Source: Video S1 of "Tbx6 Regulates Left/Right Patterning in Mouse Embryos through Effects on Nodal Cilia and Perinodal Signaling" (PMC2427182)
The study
The authors examine left/right body axis determination in mouse embryos with and without Tbx6. Part of the work is a method for live imaging of the node, a ciliated structure of the early embryo, using a genetically encoded fluorescent label.

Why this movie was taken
It is part of the basic description of the label. The embryo is E8.25 (6 somites), hemizygous for CAG::tau-GFP; the caption mentions no Tbx6 mutation. The transgene is widely expressed, and its GFP (green) is fused to the microtubule-binding protein tau, so green reports microtubules. The living embryo is cultured and viewed from its ventral side by laser scanning confocal microscopy, in a region that includes the node (its periphery is called the crown, its centre the pit). Single panel; each frame is a 3D reconstruction of a 14 µm z-stack with slices 2 µm apart (units printed as mm, presumably µm). 50 stacks, one every 5 min, about 4 h 10 min in all. No clock or scale bar is visible in the frames.

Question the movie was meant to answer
What do cells and their microtubules do in and around the node over several hours?

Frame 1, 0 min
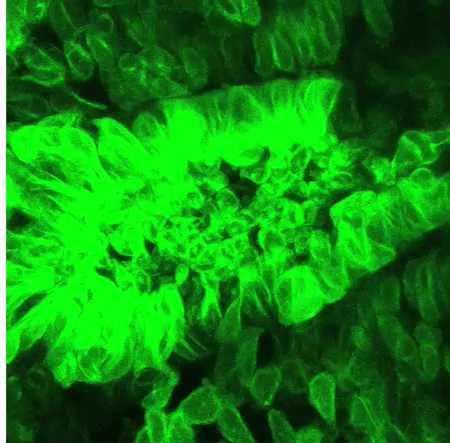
The mouse node is a shallow cup on the ventral surface of the embryo. Small pit cells line its centre, and taller crown cells ring it. In mouse embryos generally, most pit cells carry a motile cilium whose rotation drives leftward fluid flow; crown cells, many with immotile cilia, sense the flow and reduce the Nodal antagonist Cerl2 on the left. By six somites, that asymmetric signalling is normally well under way. This movie tests what the cells themselves do over hours: whether they hold position, change shape, divide or leave. Stacks 5 min apart cannot capture ciliary beating.

At the start, the node is an organised epithelial structure. Crown cells are elongated and radiate around the pit, with tau-GFP-labelled microtubules running along their long axes and densest toward the pit. Pit cells show small, crowded outlines, with dark gaps that may be real spaces or parts of the cup outside the 14 µm stack. Looser, dimmer cells outside, some spindle- or teardrop-shaped, are probably mesoderm.

The strong crown signal suggests abundant microtubules, but transgene level, cell packing and depth also contribute, and saturation hides detail there. Dark, rounded areas within many cells are probably nuclei, which exclude tau-GFP. I see no unequivocal mitotic spindle yet.

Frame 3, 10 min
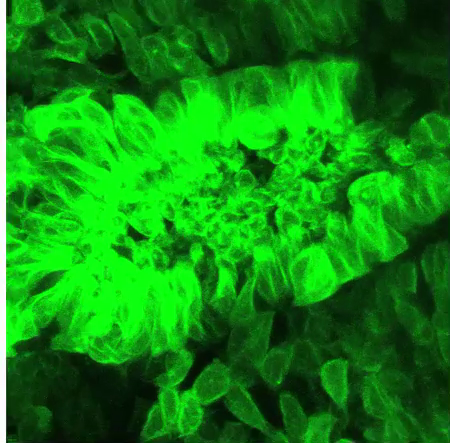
The node holds together as one epithelium over these 10 minutes: pit and crown cells largely keep their neighbours, and the dark gaps within the pit travel with the cells around them. Nearby mesoderm-like cells, including the teardrop-shaped ones, shift in much the same direction by a similar distance. This shared displacement points to growth or settling of the whole embryo in culture, rather than to cells migrating or the node rearranging.

Crown cells keep their elongated, radial form, with tau-GFP-decorated microtubules still aligned along their length. In other columnar epithelia, such arrays support cell height and transport toward the apical surface. The less saturated crown now exposes oval, dark interiors in several cells, strengthening their reading as nuclei. A slight change in imaged depth explains this dimming more simply than microtubule loss.

One rounded, strongly labelled cell at the pit–crown border is now easier to distinguish. It could be rounding for division or simply be cut at a new depth; no spindle is resolved.

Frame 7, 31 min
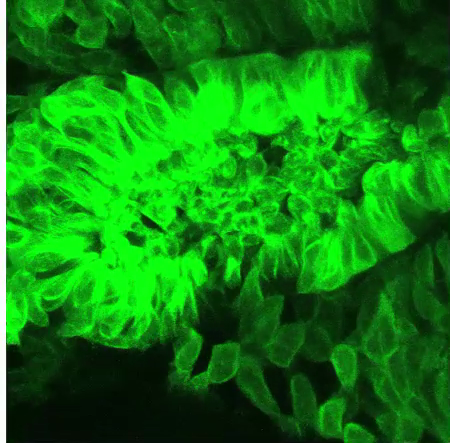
The node again keeps its architecture: pit cells stay crowded inside the crown and the pit gaps persist, while node and surrounding cells drift together. Growth or settling of the embryo still explains this better than migration.

The tissue is probably also tilting or changing depth. Mesoderm-like cells just outside one side of the crown fade progressively, the lowest of a small cluster disappearing as the dark area beside them spreads. Loss from the imaged volume is likelier than death or departure, since I see no fragmentation or directed movement. The crown's outer portions there now show more separate cell outlines and probable nuclei, also consistent with a new depth.

One neighbouring mesoderm-like cell gradually goes from rounded to angular, perhaps by remodelling its cortex and contacts, though a different optical cut could contribute.

The rounded body at the pit–crown border lengthens outward along the crown's radial axis from 20 min, and by 31 min it shows two dark, probably nuclear, interiors side by side. Two daughters re-forming their nuclei after a division would look like this, and so would two neighbouring crown cells coming into view. Saturation would have hidden any spindle at its brightest, so I cannot decide between them.

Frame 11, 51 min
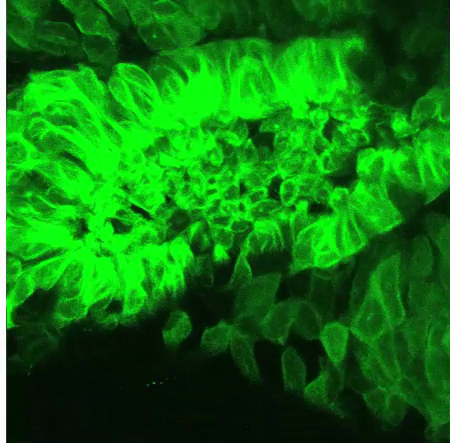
The node still behaves as a coherent epithelium: pit cells largely keep their neighbours and the slit-like pit gap persists as the tissue drifts. The drift is no longer quite uniform. Mesoderm-like cells and the crown edge beside them move farther than the opposite crown, so the node appears slightly narrower. Genuine narrowing is possible, but continued tilting explains this more simply, because the outer ends of crown cells on that side also fade and dark spaces widen between them.

The outermost mesoderm-like cell loses its visible tapered link to its neighbour and gradually becomes rounder and isolated. It may be withdrawing a protrusion, or the link may have left the imaged volume; I see no spindle to suggest mitotic rounding. Across the node, one crown cell's pointed outer end becomes smoothly oval, with the same ambiguity.

Aligned tau-GFP-labelled microtubules remain in crown cells, with no sign of wholesale disassembly.

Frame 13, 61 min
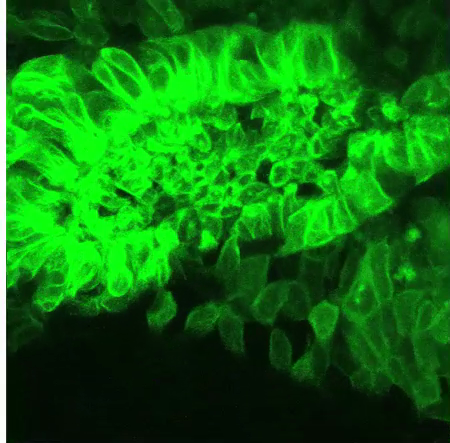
A mesoderm-like cell beside the node appears to be preparing to divide. One faint tau-GFP focus lies against its dark nucleus at 51 min; by 56 min there are two, and by 61 min both are brighter and about twice as far apart, with a thin labelled strand between them. They are most likely duplicated centrosomes, which separate over the nuclear surface and nucleate more microtubules as a cell enters mitosis. The nucleus still excludes tau-GFP, so its envelope is probably intact, which fits prophase.

In the same tissue, two compact, strongly labelled bodies, faint at 56 min, are distinct by 61 min, one with an irregular, star-like outline. Neither shows paired foci or a bipolar spindle. Shrunken dying cells or fragments are likelier than dividing cells, though the bodies may also be entering the imaged volume.

The node's epithelium holds its arrangement as it drifts: pit cells stay beside the same persistent gaps, and crown cells keep microtubules aligned along their length. Crown outlines sharpen at several outer ends, including one bulbous end around a probable nucleus, most likely because the imaged depth is still changing.

The outermost mesoderm-like cell, which had rounded, is angular again and points toward the crown. That argues against mitotic rounding and fits reversible protrusion or a shifting optical cut.

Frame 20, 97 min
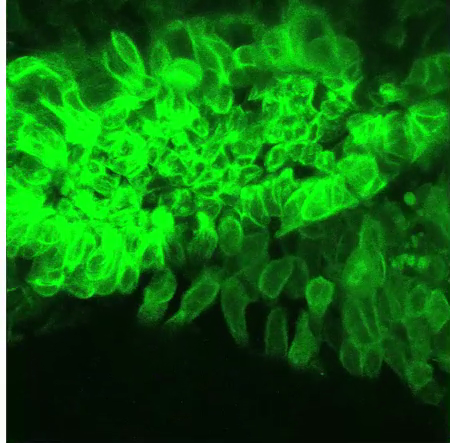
The mesoderm-like cell with paired centrosomes enters mitosis. Between 61 and 71 min tau-GFP fills its formerly dark nuclear area, so the nuclear envelope has probably broken down, and the two foci widen into the poles of a bipolar spindle. Pole spacing then stays almost constant to 97 min, as expected while a cell aligns its chromosomes before separating them.

A crown cell, on the side away from the free mesoderm margin, follows. It looks rounded from 71 min and is spherical beside the pit by 82 min, with a dark space on its basal side. Microtubules gather into a dense patch at 87–92 min and by 97 min form a thick bar across the cell, most likely a spindle seen from the side. In most epithelia, mitotic cells round up at the apical surface, which favours division in the plane of the sheet (PMC7342018).

Cell death is now the likelier explanation for the two compact bodies nearby. The star-like one becomes a row of small, round pieces, with specks beside it, while the other becomes smooth and spherical. This fits apoptosis, though no death marker confirms it.

Mesoderm-like cells at the free margin lengthen and taper outward, probably extending protrusions. Pit cells largely keep their neighbours, and the far crown's dimming again suggests tilt.

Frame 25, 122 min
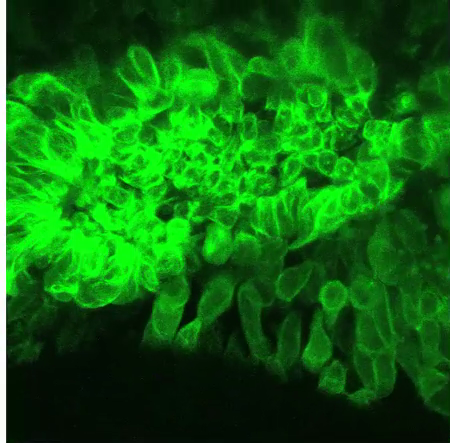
The mesoderm-like cell divides. Its spindle blurs and spreads across the cell at 102–107 min, and at 112 min the cell is pinched into two lobes, with bright tau-GFP bundles meeting at the narrow neck. This is a cleavage furrow, with spindle microtubules being squeezed into a probable midbody bridge. By 117–122 min only a short bridge remnant is left, and the daughter farther from the crown regains a dark nuclear interior. Furrowing comes about 40 min after the spindle became bipolar.

In the dividing crown cell, the spindle bar is longer by 102 min and then holds nearly the same length to 122 min, with bright ends that are probably its poles. It lies parallel to the pit's edge, so division should leave both daughters side by side in the crown. A second crown cell, on the mesoderm-facing side, now enters mitosis: its dark nucleus is clear at 112 min, labelled throughout at 117 min, and replaced at 122 min by a spindle with two bright poles.

Elsewhere, tau-GFP bundles fan through tall crown cells and converge on the pit, probably the apical-basal array of wedge-shaped cells made easier to see by depth. A few small pit cells show a central bright dot, possibly a basal body or a cilium seen end-on. The presumed apoptotic fragments fade by 117 min, through clearance or loss from the volume. One angular mesoderm-like cell rounds but keeps a dark nuclear interior, so it is not in metaphase.

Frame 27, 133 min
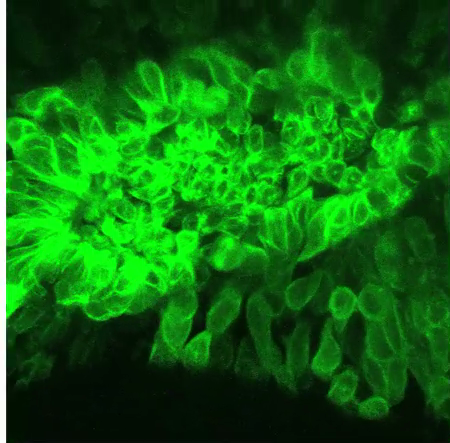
The dividing crown cell, on the side away from the free mesoderm margin, undergoes cytokinesis. Its spindle bar breaks up by 128 min as the cell broadens, and by 133 min a furrow cuts into the cell and gives it two lobes. The cleft opens from the outer, basal side, while the lobes stay joined beside the pit. In many other epithelia the furrow also closes toward the apical surface, which helps keep the daughters attached to their neighbours there. The furrow appears about 45 min after the first spindle-like patch.

The second crown cell, facing the mesoderm, is fully rounded and keeps a bipolar spindle with two bright poles at an almost unchanged spacing. That fits a cell still aligning its chromosomes.

The two mesoderm-like daughters separate further; the one farther from the crown is round with a dark nucleus, and a small bright dot marks what is probably the last of the bridge. The round mesoderm-like cell touching it also keeps a dark nuclear interior, so it is probably in interphase.

Two neighbouring pit cells keep their central tau-GFP dot as the tissue drifts, which favours a real structure, probably a basal body or a cilium seen end-on. At the free margin, a flattened mesoderm-like cell plumps into an oval, perhaps by retracting contacts or entering the volume more fully.

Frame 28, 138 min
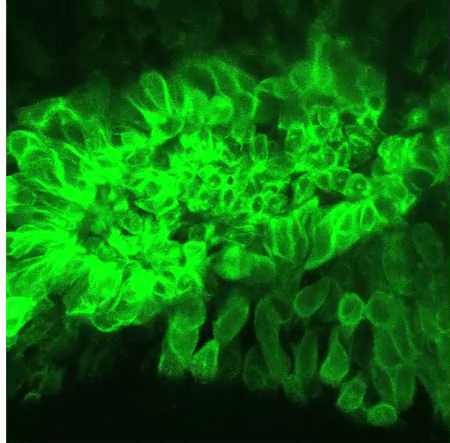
The furrow deepens in the dividing crown cell. By 138 min two rounded lobes are separated on their basal side and still meet beside the pit, where fine tau-GFP strands converge, perhaps the compacted remains of the spindle midzone. The daughters differ in brightness, probably because they lie at different depths. Both remain within the crown, as the spindle's orientation along the pit edge predicted.

The second crown cell, facing the mesoderm, is still in mitosis: it stays rounded, and its spindle keeps a bright mass at each end. The separated mesoderm-like daughter again shows a dark nucleus and sits against its round neighbour, which has neither spindle nor furrow.

The node otherwise holds its arrangement while it drifts with the mesoderm. At the fan end, tau-GFP-labelled bundles still converge on the same dark recess, which suggests that the crown's narrowed apices stay anchored around the pit, probably by apical junctions. The drift also brings a strongly labelled group of cells into view just outside the fan end. Their identity is unclear; they could be axial mesoderm continuing from the node, or endoderm.

The central dot persists in both neighbouring pit cells, still consistent with a basal body or cilium.

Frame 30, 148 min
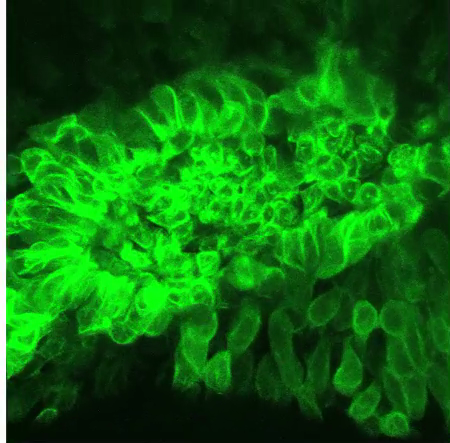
The divided crown cell's daughters return toward interphase. At 143 min two bodies lie side by side at the pit's edge, and by 148 min each shows a darker interior; the brighter one has a labelled rim around it. A re-formed nuclear envelope excludes tau-GFP in this way, so the pair most likely marks the end of mitosis. Both daughters still touch the pit border, so this division has added a cell to the crown rather than releasing one into the mesoderm.

The second crown cell, facing the mesoderm, remains rounded around its spindle, now about 25 min after the poles first appeared, with no furrow yet.

Near the free margin, several mesoderm-like cells become fuller: the outermost flattened cell rounds and shows a dark, probably nuclear, interior, while two angular cells become more oval. Because they change together, a depth shift is likelier than coordinated mitotic rounding.

The node otherwise drifts as a coherent sheet, the fan end somewhat farther than the opposite end, probably through tilt. Crown microtubule bundles still converge on the pit, with outer cell ends separating more clearly. The two neighbouring pit cells keep their tau-GFP dots, further supporting basal bodies or cilia seen end-on.

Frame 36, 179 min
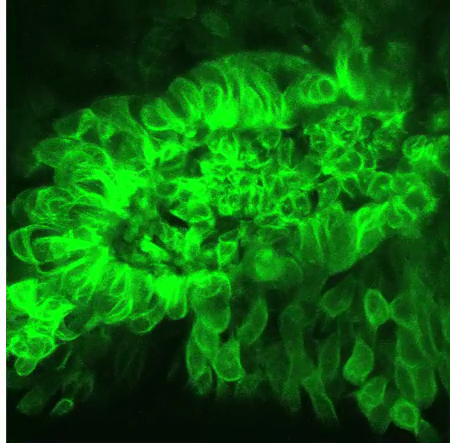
The divided crown cell's daughters settle back into the crown. One stays compact and rounded beside the pit to about 163 min, then merges into its neighbours' dense apical microtubules; the other lengthens outward and looks columnar by 158–163 min. Regrowing an apical-basal shape would let a daughter rejoin the epithelium.

The second crown cell, facing the mesoderm, keeps two recognisable spindle poles to about 168 min, more than 40 min after they appeared. By 173–179 min the spindle is blurred and only one polar patch stands out. I see no furrow; anaphase along the viewing direction, a long metaphase or loss of focus could each explain this.

The crown keeps its wedge-shaped architecture while the embryo drifts. At the fan end, outer parts of crown cells reveal dark, probably nuclear, interiors, edged by fine microtubules that gather into dense bundles beside the pit. The recess and slit-like gaps darken and widen; the pit could be opening, but changing optical depth explains this more simply. On the mesoderm-facing crown, a compact bright cell comes to show fibres splaying outward by 179 min, looking columnar rather than mitotic.

The central dots in the two pit cells are still visible at 179 min, one clear and one fainter, so they have lasted about an hour. In the mesoderm-like tissue, one oval cell tapers toward its neighbour, perhaps as contacts remodel.

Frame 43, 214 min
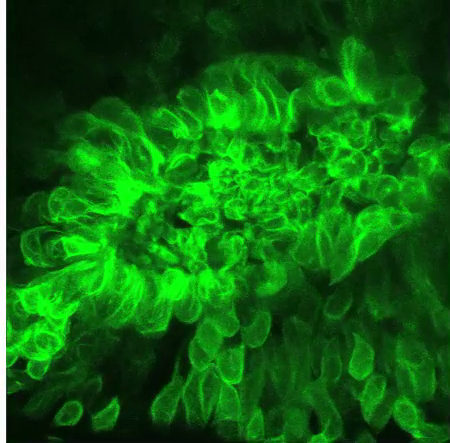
The node remains one epithelium, but its cell profiles change unevenly. The fan end moves inward more than the opposite end, so the node looks slightly shorter. Real contraction is possible, though continued tilt is simpler. Gaps among the pit cells are largest around 189 min and smaller by 214 min, which counts against progressive pit opening.

The second crown cell to enter mitosis loses its recognisable spindle by 194 min. From 199 min it, or a cell in its place, is a crescent of label around a darker area. Mitotic exit could look like this, but I see no furrow or daughter pair, so its outcome is unknown. At the pit border beside it, an angular cell gives way between 189 and 204 min to a round, dark-centred profile without a spindle; rounding, or a nucleus or space entering the volume, could explain it.

At the fan end, tau-GFP-labelled microtubules cage probable nuclei and still gather toward the pit, suggesting stable apical-basal arrays. The strongly labelled group outside it sends a thin, straight process along the node's edge by 189–199 min, probably a microtubule-containing protrusion.

Of the two pit-cell dots, one fades by about 199 min while the other stays clear to 214 min. Several teardrop-shaped mesoderm-like cells become visible at the free margin by 204 min; their near-simultaneous appearance favours entry into the imaged volume.

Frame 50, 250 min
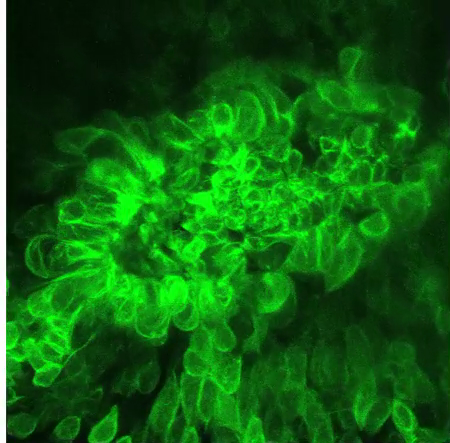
The node ends the movie as the same cup-shaped epithelium: crown cells still gather tau-GFP-labelled microtubules toward the pit, and pit cells stay crowded, with sharper individual outlines by 250 min. Over four hours, the tissue keeps its organisation while some of its cells divide or change shape.

The clearest late change is in a cell at the crown's edge, at the end opposite the fan. It shortens from a long, tapered form at 214 min to a compact oval by 224 min and is round beside a pit gap by 235 min, then stays so while its neighbours remain columnar. The earlier crown mitosis also began with rounding beside the pit, so this cell may be entering division. No spindle has formed by 250 min, however, and loss of a basal attachment or tilt could also round it.

The second crown cell that had entered mitosis, or a cell in its place, remains a rounded body with label curving around a dark, possibly nuclear, interior; daughters are still not resolved. The compact crown cell that splayed fibres also rings a dark interior, supporting interphase. The remaining pit-cell dot is visible at 219 min and lost by 230 min, probably through depth.

Beside the mesoderm, the strongly labelled group again shows a thin, straight process from 240 min, brighter than before. Nearby teardrop-shaped cells fade, probably by leaving the volume.

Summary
The mouse node is a shallow epithelial cup: pit cells, many bearing motile cilia that drive leftward flow, lie within a ring of flow-sensing crown cells. At 0 min, crown cells radiate around crowded pit cells, with tau-GFP-labelled microtubules along their long axes and densest toward the pit. The tissue then drifts mostly as a sheet, and pit cells largely keep their neighbours. By 122 min, converging bundles at one end suggest stable apical-basal arrays in wedge-shaped crown cells.

Against this stable background, cells divide. In a mesoderm-like cell beside the node, paired centrosomes separate at 56–61 min, a bipolar spindle lasts from about 71 to 97 min, and the cell cleaves at 112 min. A crown cell rounds beside the pit by 82 min, holds a spindle parallel to the pit edge, furrows at 133 min and leaves two daughters in the crown by 143–148 min. A second crown cell forms a spindle at 122 min and keeps it to about 168 min, but I see no furrow. Two compact bodies beside the node (61–97 min) probably reflect cell death. At 250 min the cup and its converging microtubules persist.

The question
The movie answers the question in good part. Node cells mostly hold position for four hours, with no wholesale migration, dispersal or microtubule disassembly, and crown microtubules stay aligned toward the pit. Individual cells rebuild their microtubules completely when they divide: the long arrays give way to a spindle for some 35–45 min, and in the crown one daughter looks columnar again within half an hour of furrowing. Surrounding mesoderm-like cells vary more in shape (51, 122 and 148 min), consistent with protrusion and contact remodelling. Cell death remains unproven without a marker. Drift, depth changes and early saturation limit tracking, and 5-min sampling cannot show ciliary beating or microtubule growth. With one embryo and no comparison, the movie cannot test Tbx6.

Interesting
1. Crown cells enter mitosis while the node is still intact: one divides at 133 min, its furrow opening from the basal side and both daughters staying at the pit's edge, and another carries a spindle from 122 min. Division in the plane of the sheet may let the crown grow without breaking its ring. Confidence is high for the first division, low for any general rule from so few. Phospho-histone H3 counts in crown and pit, with spindle angles measured in deeper stacks, would test it. Crown cells sense flow with a cilium, so it would also be worth asking whether a dividing cell stops sensing; a cilium reporter would show this.

2. Two neighbouring pit cells carry a central dot from about 117 min, one to about 194 min and the other to 219 min. Such persistence suggests a basal body or a cilium seen end-on, in which case the label could report cilium position in living cells. Confidence is moderate to high for a real structure, low for its identity. Staining for gamma-tubulin and Arl13b, or fast imaging with a cilium reporter, would decide.

3. Crown cells' outer ends change from a packed palisade at 0 min to separate bulbs around probable nuclei at 250 min. Basal adhesion may loosen as the node remodels, or culture and imaging may stress the cells. Confidence is low because tilt could do this; deeper stacks with membrane and laminin labels, plus unimaged controls, would test it.

